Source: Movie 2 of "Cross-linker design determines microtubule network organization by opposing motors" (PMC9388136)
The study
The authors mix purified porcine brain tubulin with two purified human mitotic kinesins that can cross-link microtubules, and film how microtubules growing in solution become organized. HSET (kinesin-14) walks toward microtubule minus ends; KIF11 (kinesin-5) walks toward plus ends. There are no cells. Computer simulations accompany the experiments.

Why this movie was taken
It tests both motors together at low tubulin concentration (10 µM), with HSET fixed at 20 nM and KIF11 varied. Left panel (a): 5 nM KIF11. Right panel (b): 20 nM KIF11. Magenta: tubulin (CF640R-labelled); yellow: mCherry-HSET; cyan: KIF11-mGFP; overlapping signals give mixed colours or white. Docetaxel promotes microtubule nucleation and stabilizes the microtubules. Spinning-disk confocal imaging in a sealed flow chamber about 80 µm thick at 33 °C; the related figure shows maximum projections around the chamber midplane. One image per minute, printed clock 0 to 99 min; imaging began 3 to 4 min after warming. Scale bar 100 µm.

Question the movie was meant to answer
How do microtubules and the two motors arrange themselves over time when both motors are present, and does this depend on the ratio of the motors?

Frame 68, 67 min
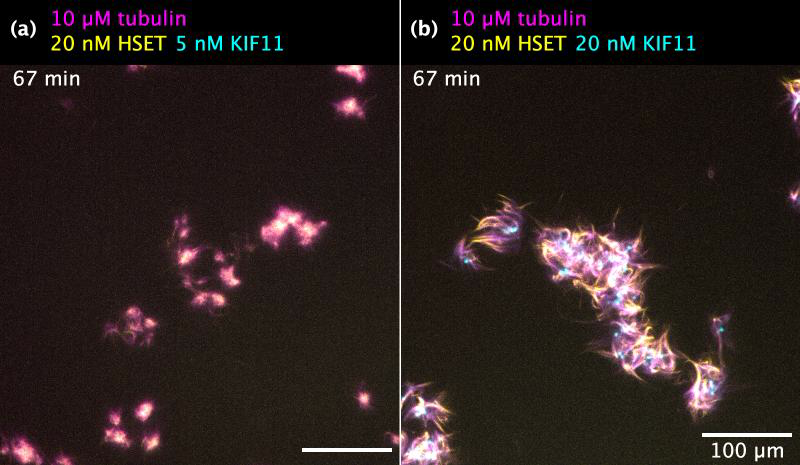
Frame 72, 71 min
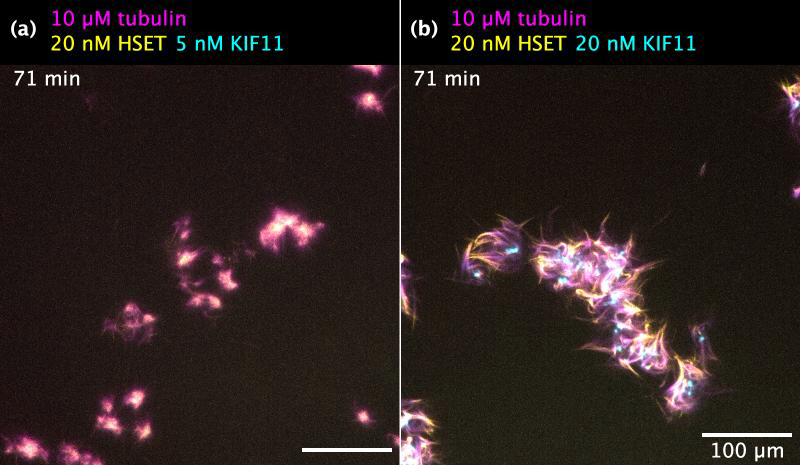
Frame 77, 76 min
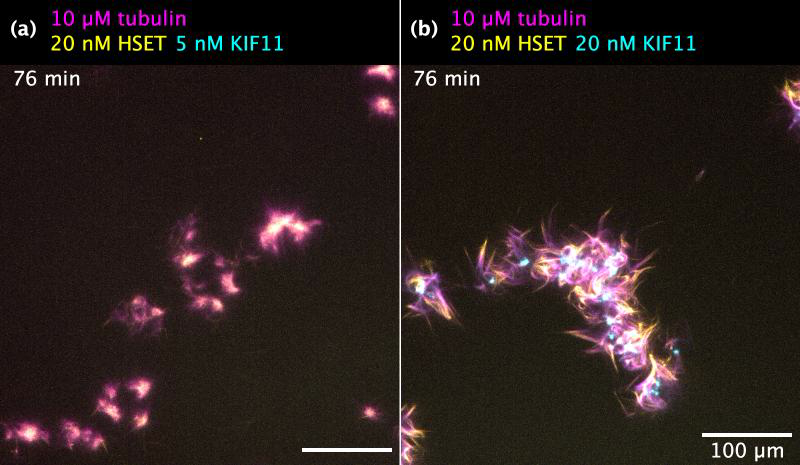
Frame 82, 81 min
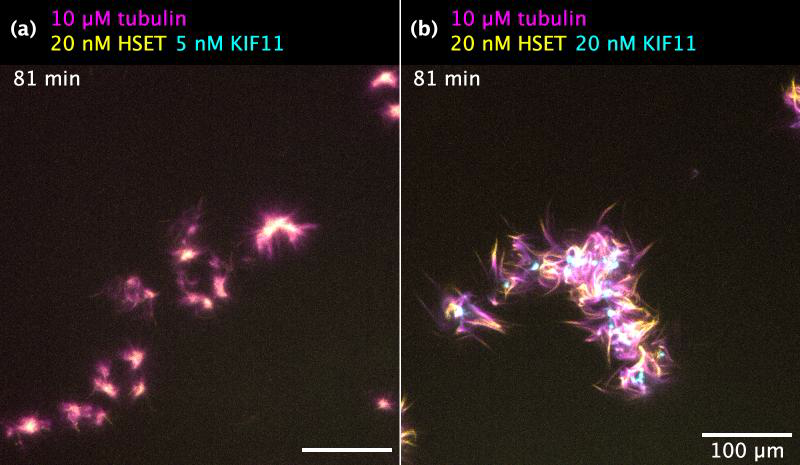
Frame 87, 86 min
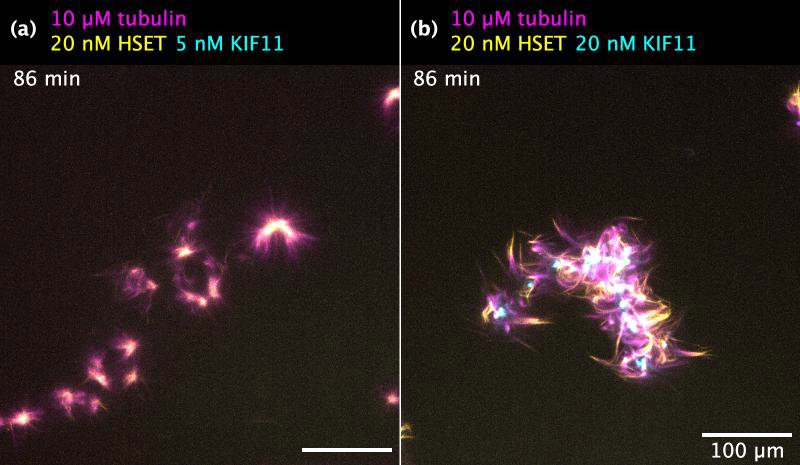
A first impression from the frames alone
Spindle-like pair with KIF11 at both poles and HSET-rich arcs between: an inverted spindle in which KIF11, not HSET, could supply the contraction. Seen: two KIF11 foci are spanned by curved HSET-rich bundles and approach each other (notes: about 63 to 39 µm), keeping their identity. Established: KIF11 moves antiparallel filaments apart with minus ends leading, and HSET does the opposite. Inference: if plus ends sit in the foci, the overlap between them is a minus-end overlap. There KIF11 would draw the foci together, and HSET would push them apart until the minus ends just meet, then hold them. That reverses the usual spindle roles and the earlier assumption that mainly HSET pulls. It would make HSET the tether or brake and KIF11 the contractile motor in this mixture.

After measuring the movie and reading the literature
Two motor-centred stars mesh and draw closer
Two microtubule stars with kinesin-5 (KIF11) at their centres touch through kinesin-14 (HSET)-tipped arms and draw closer as the arms mesh, but they were already approaching faster before they touched, so the movie cannot show that KIF11 in the bridge pulls them.

What cannot be settled here comes first. The claim that KIF11 pulls this pair needs inhibition, polarity marks or 3D imaging, none available. The one kinetic test possible, whether approach speeds up when a bridge forms, is mixed: 2 of 3 pairs, including the named one, slow down; 1 of 3 speeds up.

What is there. A large and a small star, each with a KIF11-bright centre, meet through HSET-tipped arms. Their centres go from 65 µm at frame 66 to a plateau near 39 µm at frames 80-82, with little in-plane rotation. The reader's numbers hold.

What the stills hid. The stars were already closing, from 92 µm at frame 60, when no path between them rose clearly above background; a bridge appears at frames 65-68. Closing ran at 5.0 µm/min before it and 2.65 after. Foci 200-375 µm apart converge over the same minutes at 2.5-5.6% per minute; the pair exceeds them most before the bridge and falls below at the end. So in this pair the bridge does not start or speed the approach. Convergence, by flow or by network contraction, explains most of it. Against this, the lower-right pair doubles its speed at bridging (2.2 to 4.2 µm/min), above the distant foci, as a local pull would give; and field strain measured inside the network is weak and uneven.

What the bridge does. The large star's HSET band stays 28-31 µm from its own centre but moves from 26 to 8 µm from the other (frames 70-80). Arms mesh rather than shorten. If centres hold plus ends, as the paper infers, minus ends lead into the opposite star: the direction KIF11 gives, and opposite to HSET. It also speaks against HSET holding the pair where ends just meet. Passive meshing would look the same, and KIF11 in the overlap is too faint to measure. The clear HSET midzone and the plateau occur in 1 of 3 pairs; the spindle look is brief and lopsided.

Against the record. The paper already says KIF11 gathers plus ends and dominates contraction here, while HSET sits outside and antagonises it; Fig. 2A iii shows this field. Role reversal is mostly its own conclusion. Pair kinetics and meshing are not in what I read. Merger of Kif11 asters without a minus-end motor is published (PMC10014072).

Verdict. A real but later and more one-sided event than described; KIF11's force in this bridge is untested. A KIF11 inhibitor at first contact, with polarity-marked arms, would decide.

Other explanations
(a) KIF11 sliding in minus-end overlaps pulls the foci in (about 0.4 as a substantial contributor, 0.12 as main cause in the named pair). For: presumed minus ends lead past the contact to the opposite focus; residual 0-30 nm/s suits about 30 nm/s per motor pair; 1 of 3 pairs speeds up at bridging. Against: 2 of 3 slow down; overlap KIF11 unmeasured; passive meshing looks the same.
(b) HSET contracts the bridge (about 0.08). For: HSET marks the contact. Against: by its polarity it should push such an overlap apart until ends meet, yet the band moves to 8 µm from the small focus (1 of 3 pairs clearly).
(c) HSET tether that stops motion where ends just meet (about 0.1). Against: meshing goes well past first contact. A weak brake is not excluded: 2 of 3 pairs slow after contact.
(d) Plateau at f80-82 (1 of 3 pairs): steric stop at the opposite centre, or tension from the network that absorbs the large star next (about 0.5 together; untested).
(e) Out-of-plane tilt (about 0.1 as main cause). Tubulin in the pair region is steady at 138,000-154,000 from f70 to f80 and focus peaks change little, though focus sizes shrink somewhat (small 3.0 to 2.7, large 4.3 to 3.4 px rms). Projection cannot exclude tilt.
(f) Display artefact (under 0.05): foci persist over 20 frames; clipping affects intensity, not position.

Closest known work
Nearest: PMC9388136 (source, opened). Same motors and field; KIF11 gathers plus ends and dominates contraction, HSET peripheral and antagonistic, clusters coalesce on contact. Left as new: kinetics of the pairs and the meshing of HSET-tipped arms past contact.
PMC10014072 (opened): light-driven merger of two asters with kinesin-1, Kif11 or Ncd; maximum speed rises with initial separation and with motor speed. Same: asters, including Kif11 ones, drawn together by one motor type without HSET. Differs: engineered dimerizing motors, deliberately activated link, no opposing motor.
PMC6198040 (opened): KIF11 makes plus-end asters or contracting networks at low tubulin and high KIF11. Differs: CAMSAP3 nucleation; passages read concern single motors.
PMC11962486 (opened): simulation in which kinesin-5 with kinesin-14 does not give stable bipolar spindles; describes earlier alternating plus and minus poles from artificial opposing motors. Differs: simulation, local nucleation.
PMC2867311 (tried from memory as Hentrich and Surrey 2010; not in the open collection), not tested.
PMC3253673, PMC7244531, PMC6037785: title and abstract opening only.

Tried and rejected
Peak-finding tracker lost the foci on leaving its box; replaced by a blob tracker. Large-focus distances after f83 rejected: it jumps between blobs. HSET position after f81 in pair 1 not used: clipping and network contact. PIV affine fit: weak, shear-dominated strain in the stiff network; it does not confirm uniform inflow, so distances between far foci were used as baseline. Exponential fit to f60-82 (residual 1.5 µm) is loose and says nothing on mechanism. Blob-centroid distances show convergence but suffer from edge entry and mergers. Least-cost paths changed route between frames; straight-axis HSET positions used. No far-focus baseline was made for the third pair (f79-95). My first claim that the other two pairs 'do the same' was too wide: only the approach repeats. Movie 4 is greyscale without separate motor colours and Movie 1 has single motors at 35 µM; neither is a control.

